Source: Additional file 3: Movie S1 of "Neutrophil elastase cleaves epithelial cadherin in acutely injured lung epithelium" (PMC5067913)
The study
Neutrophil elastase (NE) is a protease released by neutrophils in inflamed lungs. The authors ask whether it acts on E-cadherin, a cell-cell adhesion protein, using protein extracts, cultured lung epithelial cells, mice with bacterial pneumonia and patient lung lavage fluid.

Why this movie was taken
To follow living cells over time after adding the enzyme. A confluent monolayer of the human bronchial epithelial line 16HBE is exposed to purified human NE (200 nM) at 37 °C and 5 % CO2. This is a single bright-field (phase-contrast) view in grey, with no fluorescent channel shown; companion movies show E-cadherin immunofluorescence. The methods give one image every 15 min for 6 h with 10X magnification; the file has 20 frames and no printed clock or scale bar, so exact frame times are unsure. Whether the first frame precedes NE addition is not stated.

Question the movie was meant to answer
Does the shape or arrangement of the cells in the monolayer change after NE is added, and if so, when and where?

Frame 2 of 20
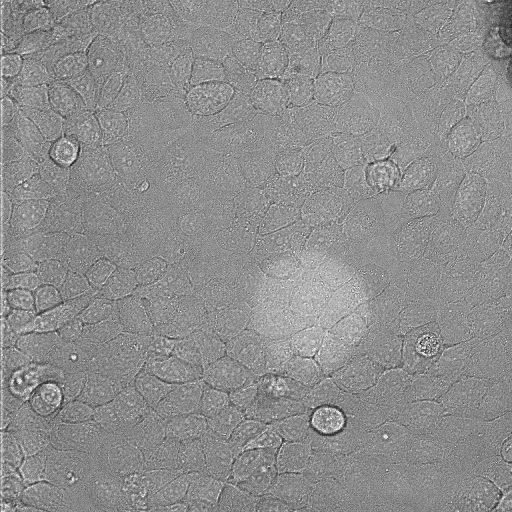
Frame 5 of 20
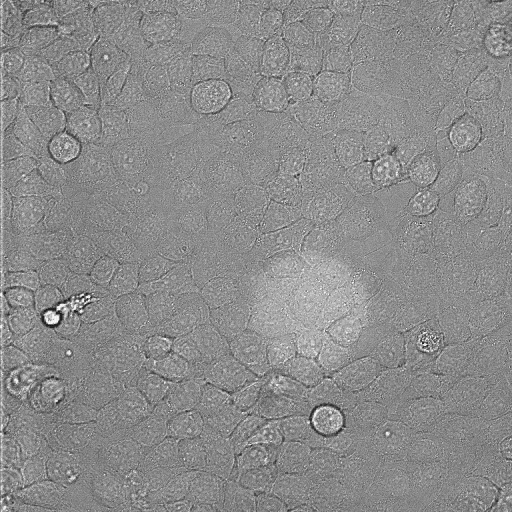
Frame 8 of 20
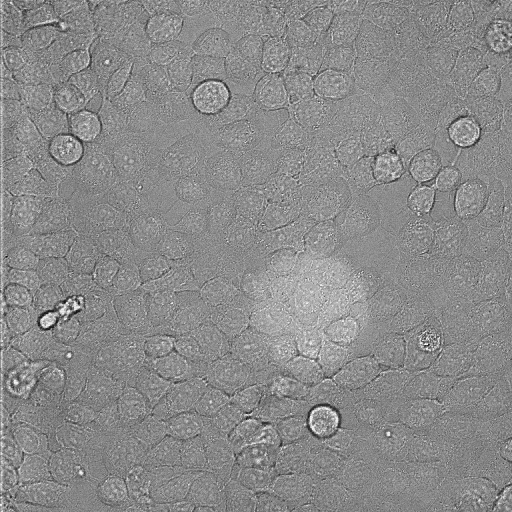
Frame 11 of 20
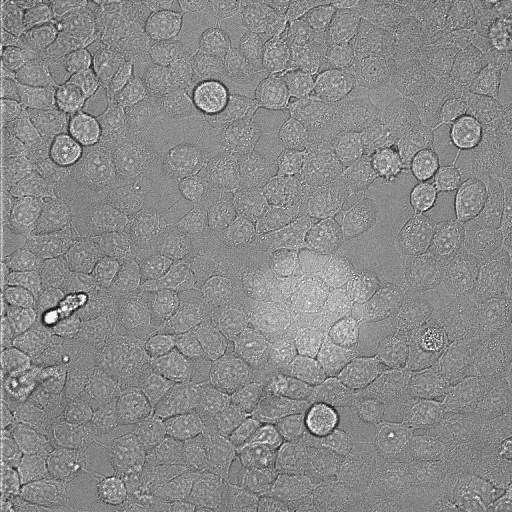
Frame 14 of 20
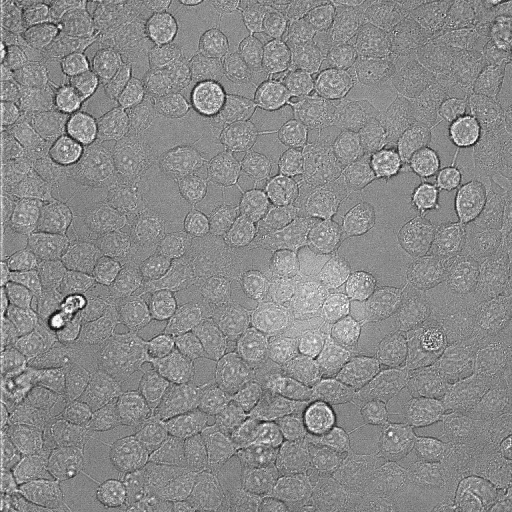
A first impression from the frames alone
Two-speed response: a few cells round almost at once, while most of the sheet holds for about half the movie and then gives way. In the frames, a handful of cells round by frames 2-8, yet most central and lower cells keep broad contacts until about frames 11-14, then retract within a few frames. Established knowledge: simple proteolysis at constant enzyme starts without a lag, so a delayed collapse would need a threshold, such as adhesion falling below cortical tension, or a second slower process. Inference: early cells may respond through signalling or weak matrix grip, and the bulk through accumulated junction loss. Changing focus could make the late phase look more abrupt.

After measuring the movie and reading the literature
Gaps open steadily; cells round up later
In this one cell sheet, a few already raised lung cells round up early after a neutrophil enzyme is added, but the rest does not hold and then collapse: all 35 gaps that could be timed begin to clear in the first 8 of 20 frames, and the late sudden look comes partly from flickering focus.

What could not be tested comes first. There is no untreated bright-field movie, no inhibitor, no focus-stable height measurement and no second elastase field, so why some cells respond early is unknown, and everything here describes one sheet.

The first reader saw a few cells round at once and the sheet hold for half the movie before collapsing. The first part stands with a qualification. Of 142 cells that reach a strong bright rim, 21 have it by frame 8, including 5 from the start, and 121 gain it later. Cells crossing early already had stronger rims in frame 1, and the early cells sit in clusters. One in the right-hand group was round at frame 1. They look predisposed; a separate signalling response is not shown.

The second part fails for gap clearing. The fluorescence companion is the same field, giving a second view of the gaps. Of 51 final gaps, 35 could be timed: 19 start to clear by frame 3, 16 between frames 3.5 and 7.5, and none at frame 8 or later. Half-clearing times form one broad peak around frame 10. Choosing gaps from bright field alone, or leaving green unnormalised, gives the same start. The fit recovers a made-up collapse at frames 11-14, and shifted masks show no fall. Selection-matched traces in the inhibitor movies drift less. Crops show central cells parting by frames 9-11. Green could fall partly through label loss before plastic is bare, and 16 gaps changed too little to time.

Three measurements favour the reader. Rim response speeds up after about frame 12. Rim onsets prefer two components at fixed thresholds and at half of each cell's rise, though not at 20% of it. Junction label away from gaps holds until about frame 13. But rim and label both depend on focus, which alternates from frame 14 (correlation -0.96 between channels). That sharpens the step at frames 12-14; odd frames rise more gently. Focus does not explain everything, since both series rise.

Our reading, an inference, is that cells shrink sideways from the start and become visibly tall later. A sheet-wide lag is not needed; a threshold within each cell remains open.

The paper reports patchy rounding with spared areas but no timing in the text read; its blots of these cells are 6 h endpoints, and its 'untreated' bright-field panel appears to be this movie's first frame. Gradual area loss leading to rounding is known for Accutase. What remains is the timing in one sheet: modest interest.

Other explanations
1. Sheet-wide threshold collapse after a lag. For: rim response speeds up after about frame 12; junction label outside gaps holds until about 13. Against: 0 of 35 gaps begin at frame 8 or later, and the same fit would find a collapse at 11-14. Likelihood 0.07. A per-cell height threshold (not sheet-wide) is a separate, open possibility: 0.2.
2. Focus change alone. For: -0.96 wobble. Against: odd and even frames each rise, and both channels show gaps. Exaggerates the step; sole cause 0.05.
3. Two distinct cell populations (receptor signalling v junction loss). For: two-component rim onsets at fixed thresholds. Against: early cells already differ at frame 1; 20%-rise onsets prefer one component; no inhibitor tested. Likelihood 0.08.
4. Handling (washing, serum-free medium, live antibody labelling) or mitosis produces early round cells. For: some are round at frame 1; no untreated movie. Against: the large upper cell stays round from about frame 5 to 20 without dividing. Contributor to the early group 0.3, compatible with the best explanation.

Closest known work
Nearest, PMC10165398 (passages opened): HeLa cells in Accutase lose area gradually over 15 min and round, ROCK-dependent; partial adhesion loss drives further loss. Same: graded area loss, then rounding. Differs: single HeLa cells, another enzyme, minutes. Left as new: only the timing in one elastase-treated confluent 16HBE sheet.
PMC5067913 (source, opened): same movie, patchy rounding and gaps without kinetics.
PMC3568866 (passages opened): plasmin makes glial cells retract by 30 min and detach by 4 h, via PAR1; sheet keeps its cell contacts.
PMC9332277 (passages opened): NE acts on endothelial junctions through PAR2 and ROCK; mechanism, not cell timing.
PMC9114116 (passages opened): NE cleaves E-cadherin and other junction proteins; no rounding time course in passages read.
PMC9872031 (abstract only): NETs open gaps in airway E-cadherin staining.

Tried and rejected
Bright-field low-texture area over time: thin cells and bare plastic overlap early. Pixel-noise estimate gave one identical value in every frame and was discarded. Whole-frame dark-area fraction in green stayed flat in the NE movie; it missed gaps we can see, so it is not counted either way. Whole-frame contrast mixes focus with height. Regions chosen as dark at frame 8 were already dark at frame 2 (0.85, falling only to 0.74, then 0.81), so that choice mostly finds dim areas and does not time gaps. Junction-label decline after frame 13 is confounded by cells leaving focus. The 40-cell strip was viewed only qualitatively.

